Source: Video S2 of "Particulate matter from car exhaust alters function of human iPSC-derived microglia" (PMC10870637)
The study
The authors make microglia-like cells (iMGLs) from human induced pluripotent stem cells of healthy donors, expose them in culture to particulate matter collected from diesel (EN590) or compressed natural gas (CNG) exhaust, and test survival, phagocytosis, reactive oxygen species and cytokine secretion.

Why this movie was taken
By its caption it is the vehicle control, without exhaust particles, for a companion movie of cells given 50 µg/ml EN590 particles. The vehicle is DMSO (0.01% in the matching still images). The main text cites this file in a sentence comparing CNG-treated with vehicle-treated cells, but the caption says vehicle. One panel, grey transmitted-light view (phase contrast in the paper's matching stills), no fluorescent marker. The donor line is not stated. One image every 30 min; the printed clock runs from 0 h to 5 h 30 min after treatment. Field 0.88 x 0.65 mm; scale bar 200 µm.

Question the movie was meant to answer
How do the shape, position and movement of vehicle-treated iMGLs behave over 5.5 h?

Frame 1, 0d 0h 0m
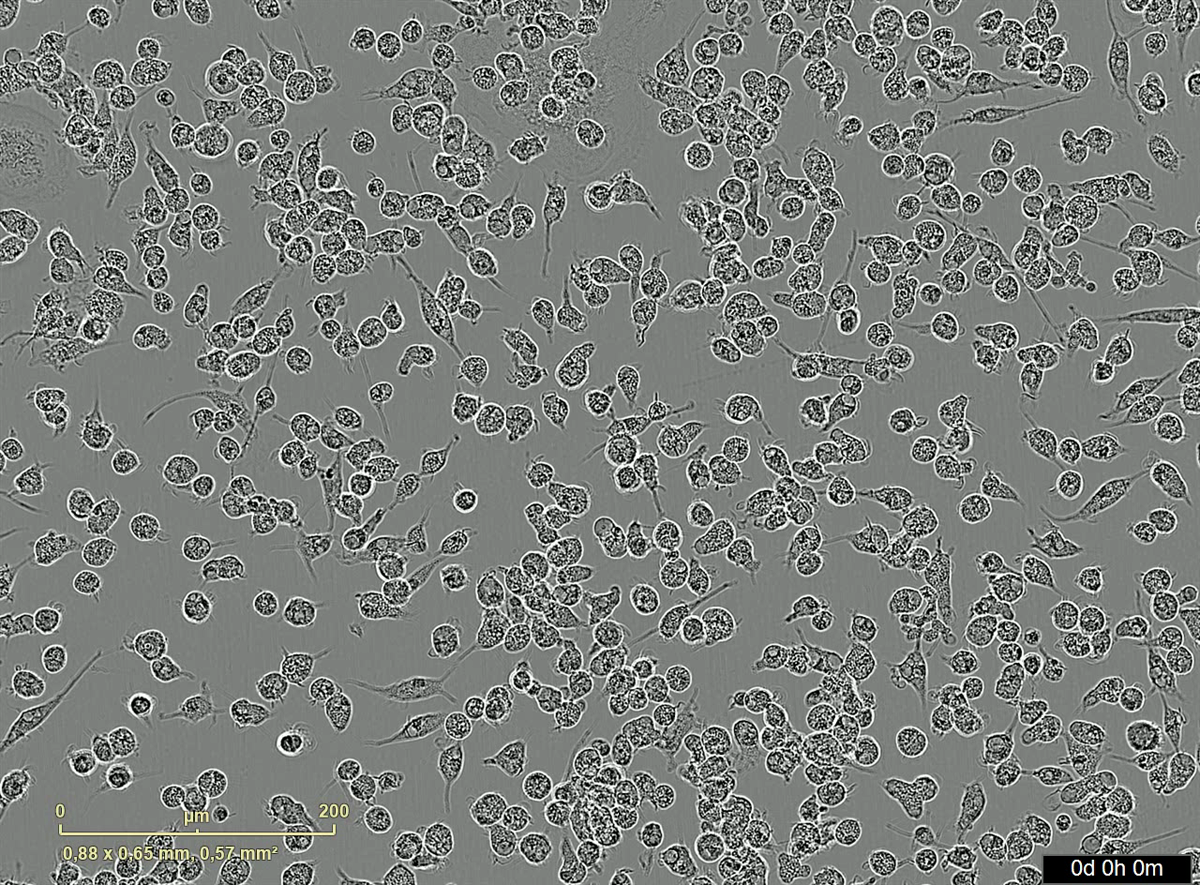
These are human microglia-like cells made from induced pluripotent stem cells, a culture model of the brain's resident macrophages. In the brain, microglia survey tissue by extending and retracting actin- and microtubule-supported processes, move toward cues such as ATP, and engulf debris. In culture they attach loosely, so their shape reflects a balance between cortical tension, which rounds them, and adhesion and protrusion, which spread them. This well received only the vehicle, DMSO, with no exhaust particles, so it should reveal the cells' baseline shape changes and motility, against which the particle-treated companion can be judged.

At time zero the population is dense and mixed. Most cells are compact and rounded, many bearing short, spiky protrusions, which suggests they are only lightly spread rather than dead. A minority are spindle-shaped or carry one or two long, thin processes, so they are adherent and polarised. A few, near the top and left edges, lie extremely flat around a granular centre. Many cells touch in chains and clumps, through adhesion, crowding or settling. Granular interiors probably reflect vesicles and lysosomes, so texture alone does not show particle uptake. A few small, strongly refractile cells may be detached or dying. One frame cannot establish movement.

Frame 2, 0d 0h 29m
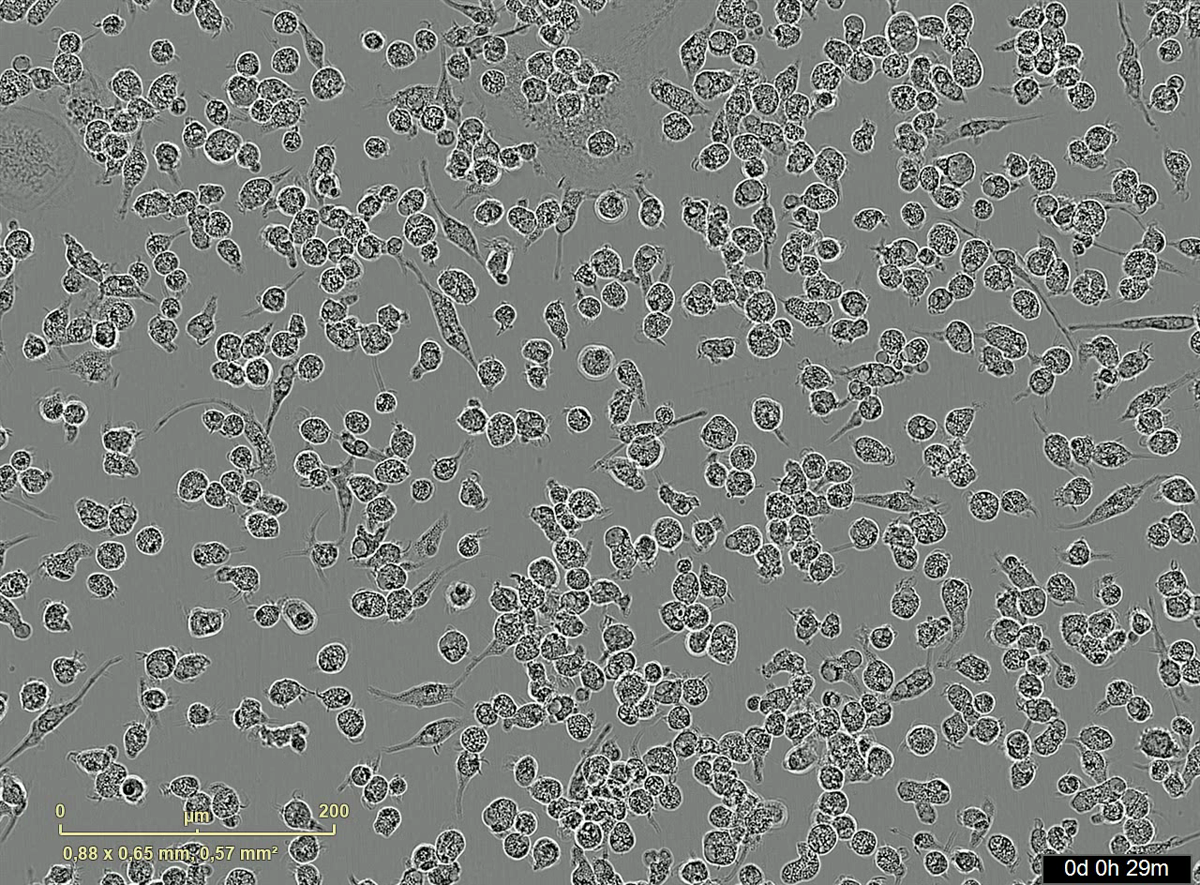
The microglia-like cells are already rearranging, and the better-anchored ones move least. Near the lower left, spindle-shaped cells keep their place apart from a small shared shift that is probably stage offset. Beyond that shift, many compact cells have changed neighbours and clump membership. Over 29 minutes, crawling, with actin-driven protrusion and myosin contraction, could account for this, but loosely attached cells may also have been carried by medium disturbed at dosing.

Processes remodel just as unevenly. Near the centre, one long process persists, while below it a spindle cell's upper process is no longer visible beside newly arrived round cells, suggesting retraction, though they may hide it. In the upper left-centre, a cell that lay at the end of a thin process now has its body spread along that line, as if it had moved or flattened along its own track. Several bright-rimmed round cells are probably weakly attached. I see no wave of blebbing or fragmentation.

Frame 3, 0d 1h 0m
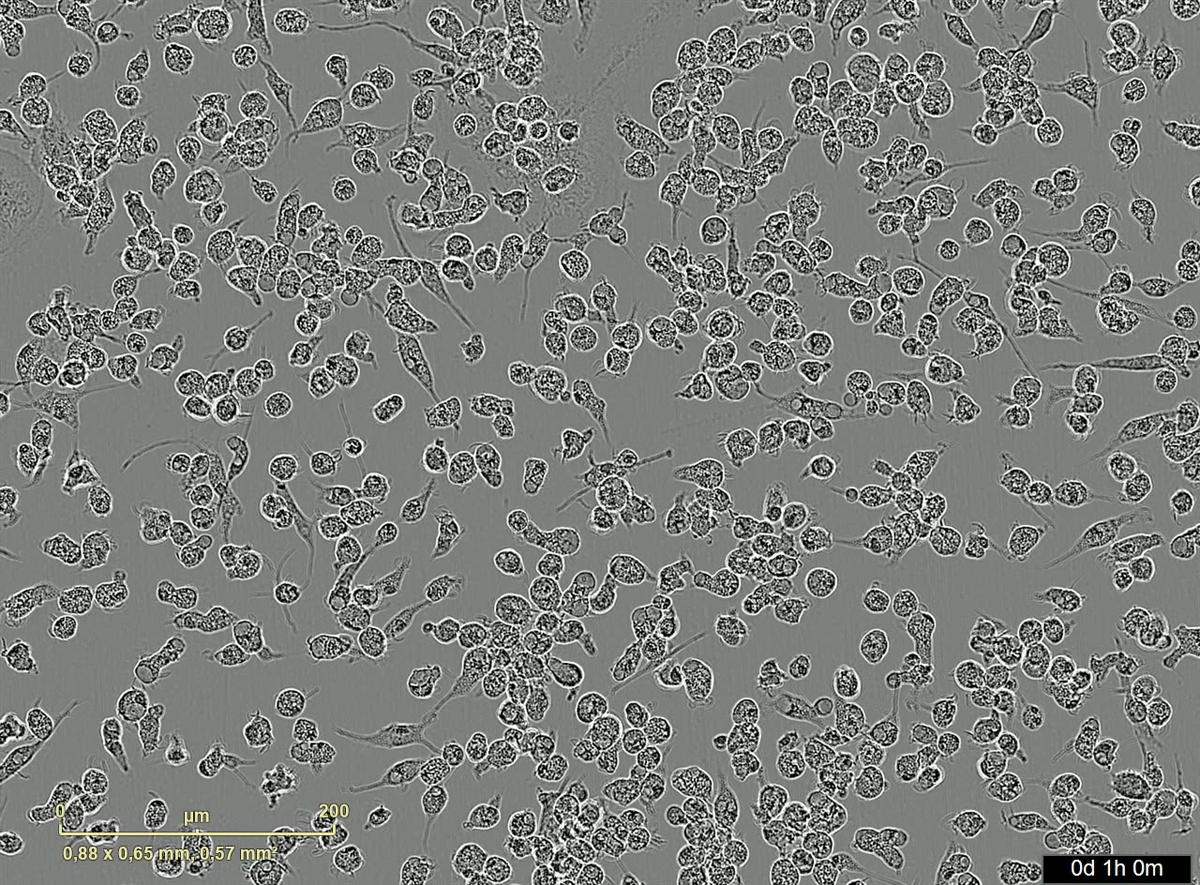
The compact microglia-like cells keep crawling or being jostled over a nearly fixed set of anchored cells, and some are now spreading. Flat cells and long processes share one displacement, so that part is stage offset; relative to them, round cells still shuffle in different directions. Rearrangement continuing past the first half hour makes active crawling more likely than dosing flow alone, though it does not exclude drift.

Right of centre, a cell with clear vacuole-like bodies has lengthened and put out a thin process. Further below, a compact cell has drawn out into a spindle, consistent with actin-driven protrusion and new adhesion. Change also runs the other way: a nearby spindle cell now appears as a rounded body with a thin tail, probably by contraction, unless another cell has climbed onto it. Below centre, round cells have moved off a slender process they partly covered, showing that disappearance need not mean retraction. There is still no widespread blebbing.

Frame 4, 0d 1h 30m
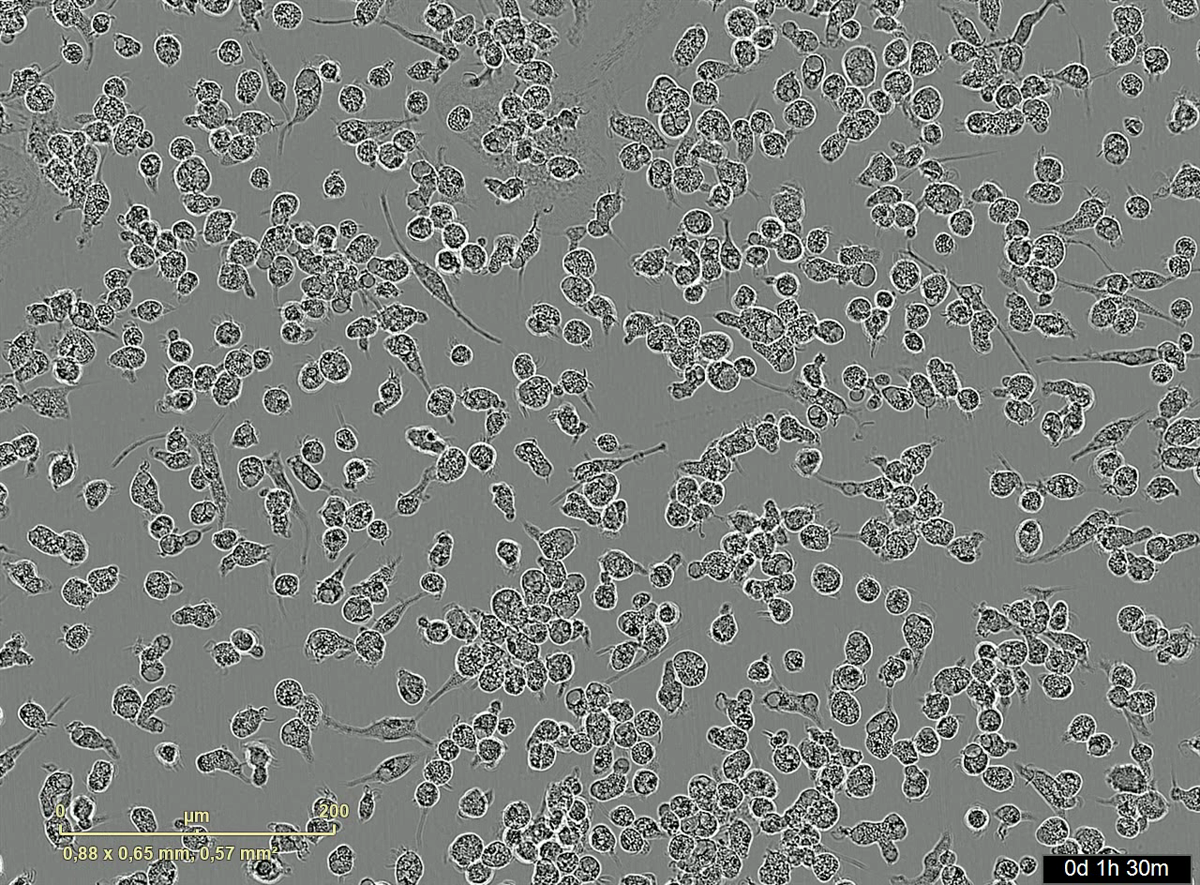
The microglia-like cells are in steady turnover: individual cells build and withdraw processes while the mix of shapes barely changes. In the star-shaped cluster right of centre, a cell that was compact with a rounded body at its edge has drawn out a tapering process toward a neighbour, with a vacuole-like swelling along it. The spindle cell left of the upper centre keeps its upper end in place as its lower tip advances by roughly 25 µm, as expected if actin-driven protrusion outpaces rear retraction. The lengthened vacuole-bearing cell now ends in a forked, curled tip, possibly from local branching. Below the cluster, an elongated cell has gathered into a rounder body with a thin tail, probably by contraction.

Compact cells keep regrouping, yet an isolated pair below the cluster has hardly moved beyond the stage offset. Such unevenness weakens uniform medium drift as the main cause. No widespread blebbing or cell loss appears.

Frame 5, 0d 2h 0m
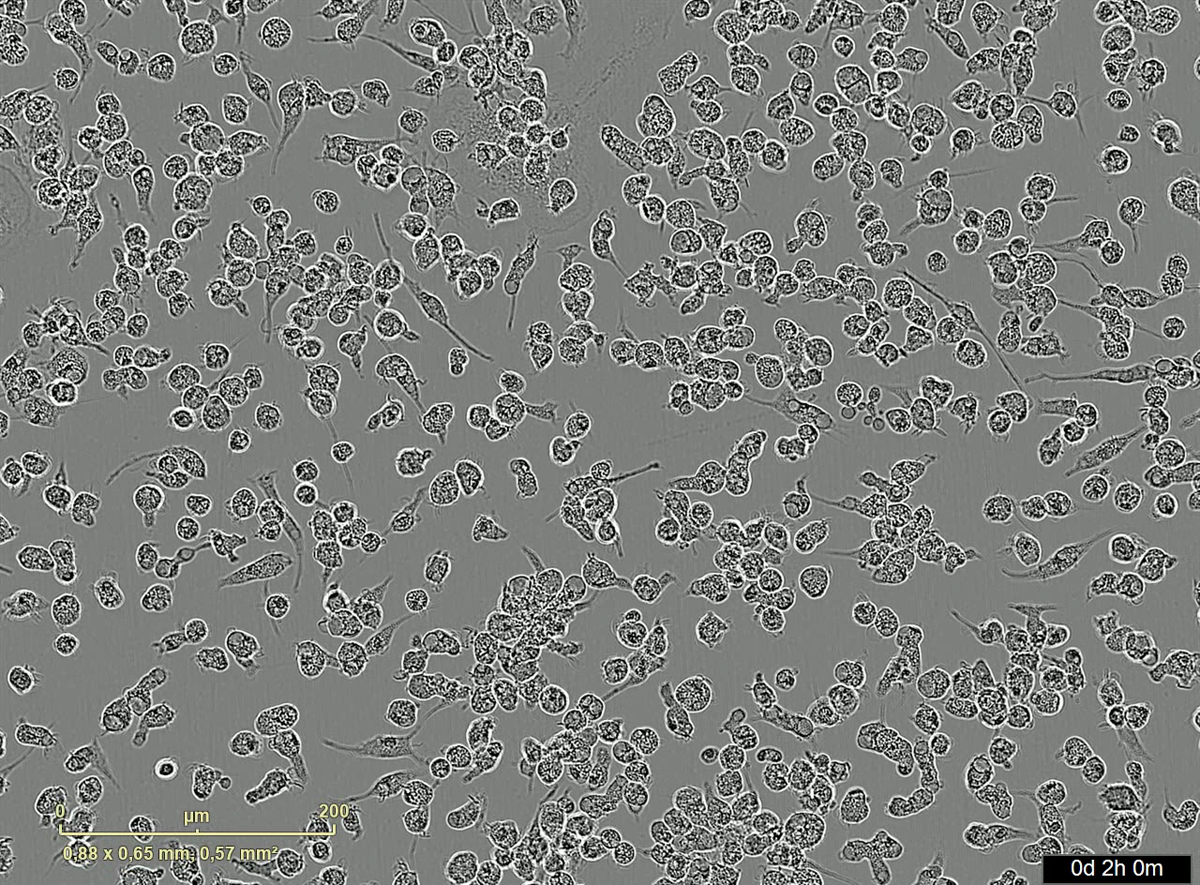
The microglia-like cells keep reshaping their processes without a net shift toward rounded or spread forms. Right of centre, the vacuole-bearing cell has lost its forked, curled tip and now has a blunt end with fine spikes, while its opposite process persists. If the fork was a branch, it lasted less than an hour, as expected when actin-based protrusions fail to form stable adhesions. In the clump below and to the right of the star-shaped cluster, a compact cell now appears with a tapering process of about 25 µm, unless another cell replaced it.

Persistent processes on the star-shaped cluster and the long central cell suggest that some adhesions outlast this turnover, even as compact cells regroup into new chains.

Two local changes could be injury. Smooth, pale spheres beside a round cell near the vacuole-bearing cell, present since 0 h 29 min, are now joined by several smaller separate bodies, which could be shed fragments, persistent blebs or small neighbours. One cell near the scale bar is now a smooth, refractile sphere. The population shows no widespread blebbing.

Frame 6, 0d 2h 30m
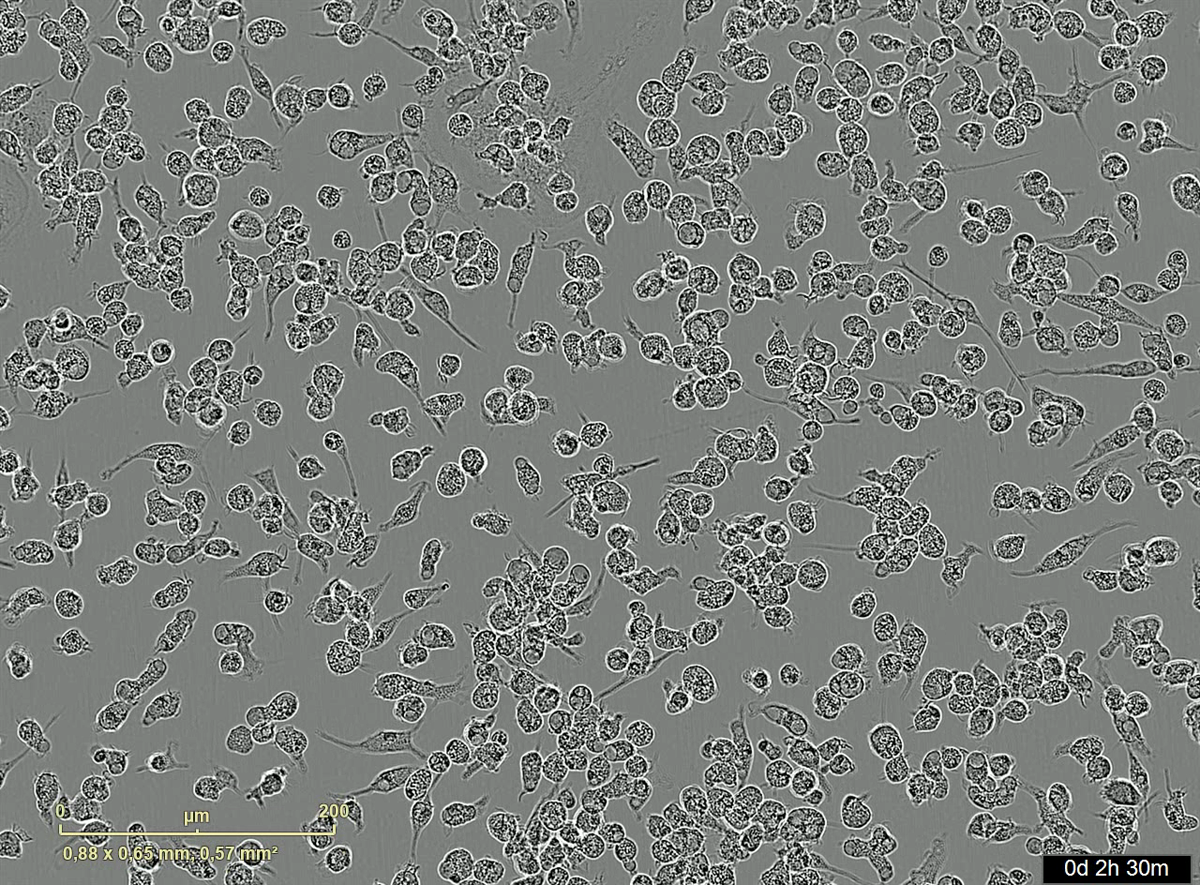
The microglia-like cells are still exchanging contacts and remodelling, and one suspected injury now looks reversible. The smooth, refractile sphere near the scale bar is now, at nearly the same place after stage offset, an irregular cell with short processes. It was therefore probably rounded up and has re-spread, although a neighbour could have replaced or contacted it. The pale bodies near the vacuole-bearing cell are still there, with two smooth spheres and a chain of smaller bodies between round cells, so they have been neither dispersed nor engulfed. The larger spheres have lasted about two hours, which argues against a brief burst of blebbing.

The dense central clump has loosened, and a cell on its flank now shows a long tapering process, as if pulling outward. Smooth domes at its edge may be vacuoles or blebs, but some were already there. A ragged cell has separated from the star-shaped cluster. The spindle to its right has pushed its upper tip about 15 µm further while its other tip drew back slightly, and a cell near the upper right is more clearly multipolar, fitting active protrusion rather than passive drift.

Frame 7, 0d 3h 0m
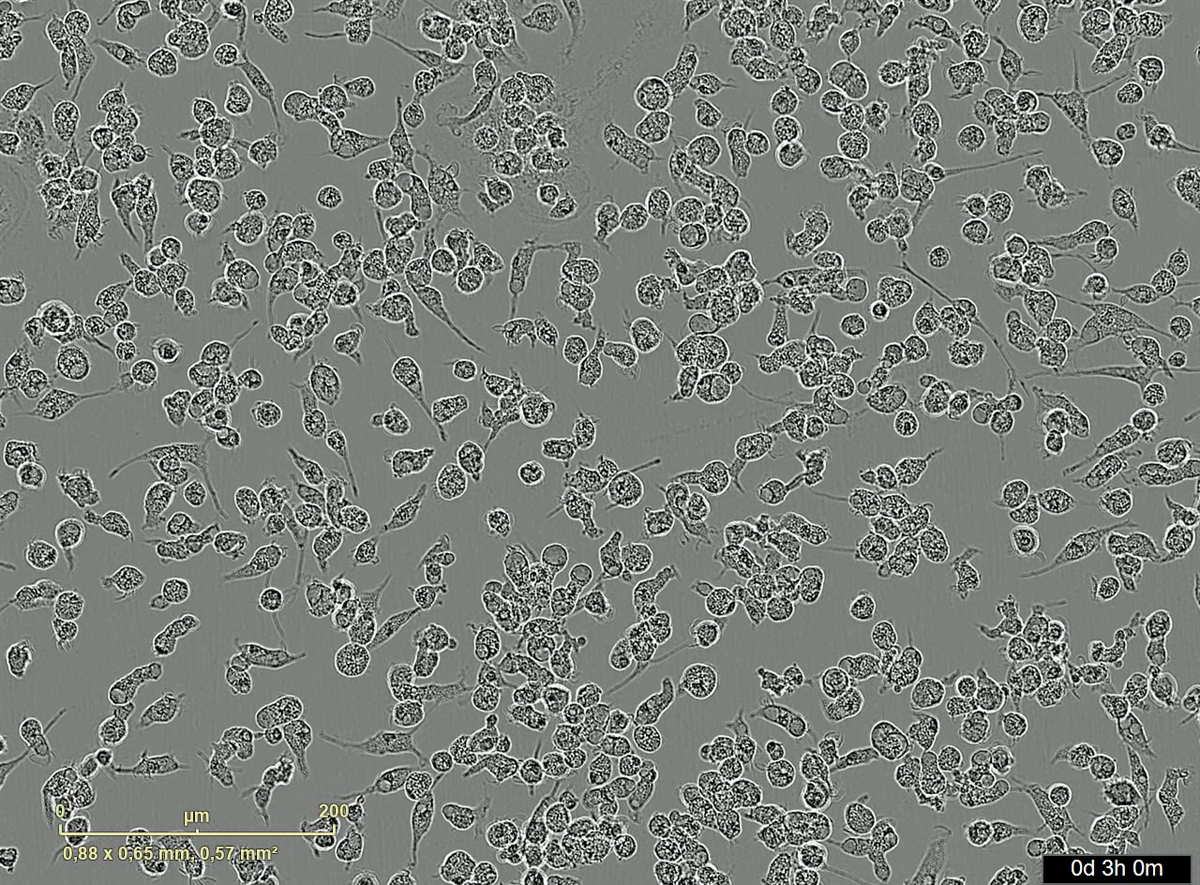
The microglia-like cells show again that rounding can be reversible. The once-spherical cell near the scale bar, if it is the same one, has gone from irregular to clearly elongated. Below and right of centre, a small refractile cell now appears irregular with blunt protrusions, touching its small neighbour. Re-spreading implies renewed protrusion and adhesion, which dying cells would be unlikely to manage.

The vacuole-bearing cell seems to be moving its body along its own axis. Its long left process stays anchored and looks thinner, while the body sits roughly 10 µm farther right and the opposite process has been withdrawn or absorbed. Just beyond it, only one pale sphere is still distinct, and a large oval cell with a big rounded compartment lies where the smaller bodies were. It may cover them or have engulfed them, which this view cannot decide. In the star-shaped cluster, one process keeps its tip while its cell body rounds. Near the right edge, an elongated cell has broadened into a flat triangle.

The smooth domes on the central clump, which already stood out at 2 h, remain. Dynamic blebs usually retract within minutes, so vacuoles or stalled blebs are likelier.

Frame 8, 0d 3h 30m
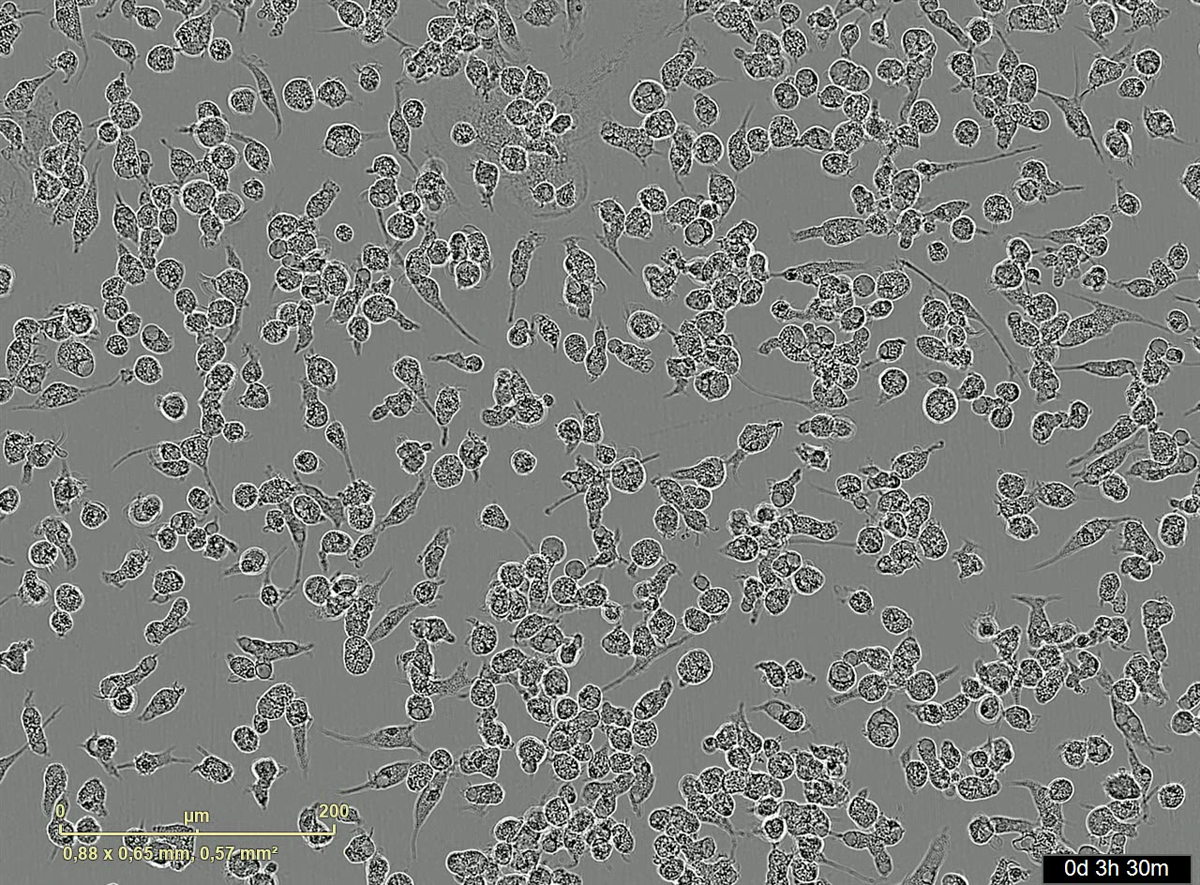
The microglia-like cells keep trading extension for retraction, with neither state winning. In the upper centre, the cell that arched one arm sideways is now a straight spindle, so the arm has probably been withdrawn. Just to its right, a cell in a former round-cell chain now bears a tapering process of about 25 µm. Near the lower right, a cell has broadened into a flared front beside its cluster, consistent with actin-driven spreading.

Contacts also break. Right of centre, a cell joined to its neighbour by a narrow neck has gathered into a short teardrop, probably as myosin contraction shortened a weakly held process. By contrast, both outer tips on the star-shaped cluster stay nearly fixed as its cells rearrange, consistent with lasting adhesions.

The smooth domes on the central clump have now lasted about an hour and a half, further weakening dynamic blebbing. The smaller one was carried on a cell's neck half an hour ago. That neck is no longer visible, and the dome now stands as a smooth sphere about 15 µm across beside a round cell. It may have pinched off as the cell rounded, or its link may be hidden. Rounded compartments in a few large cells could be vacuoles, engulfed material or overlapping cells. I see no widespread blebbing or detachment.

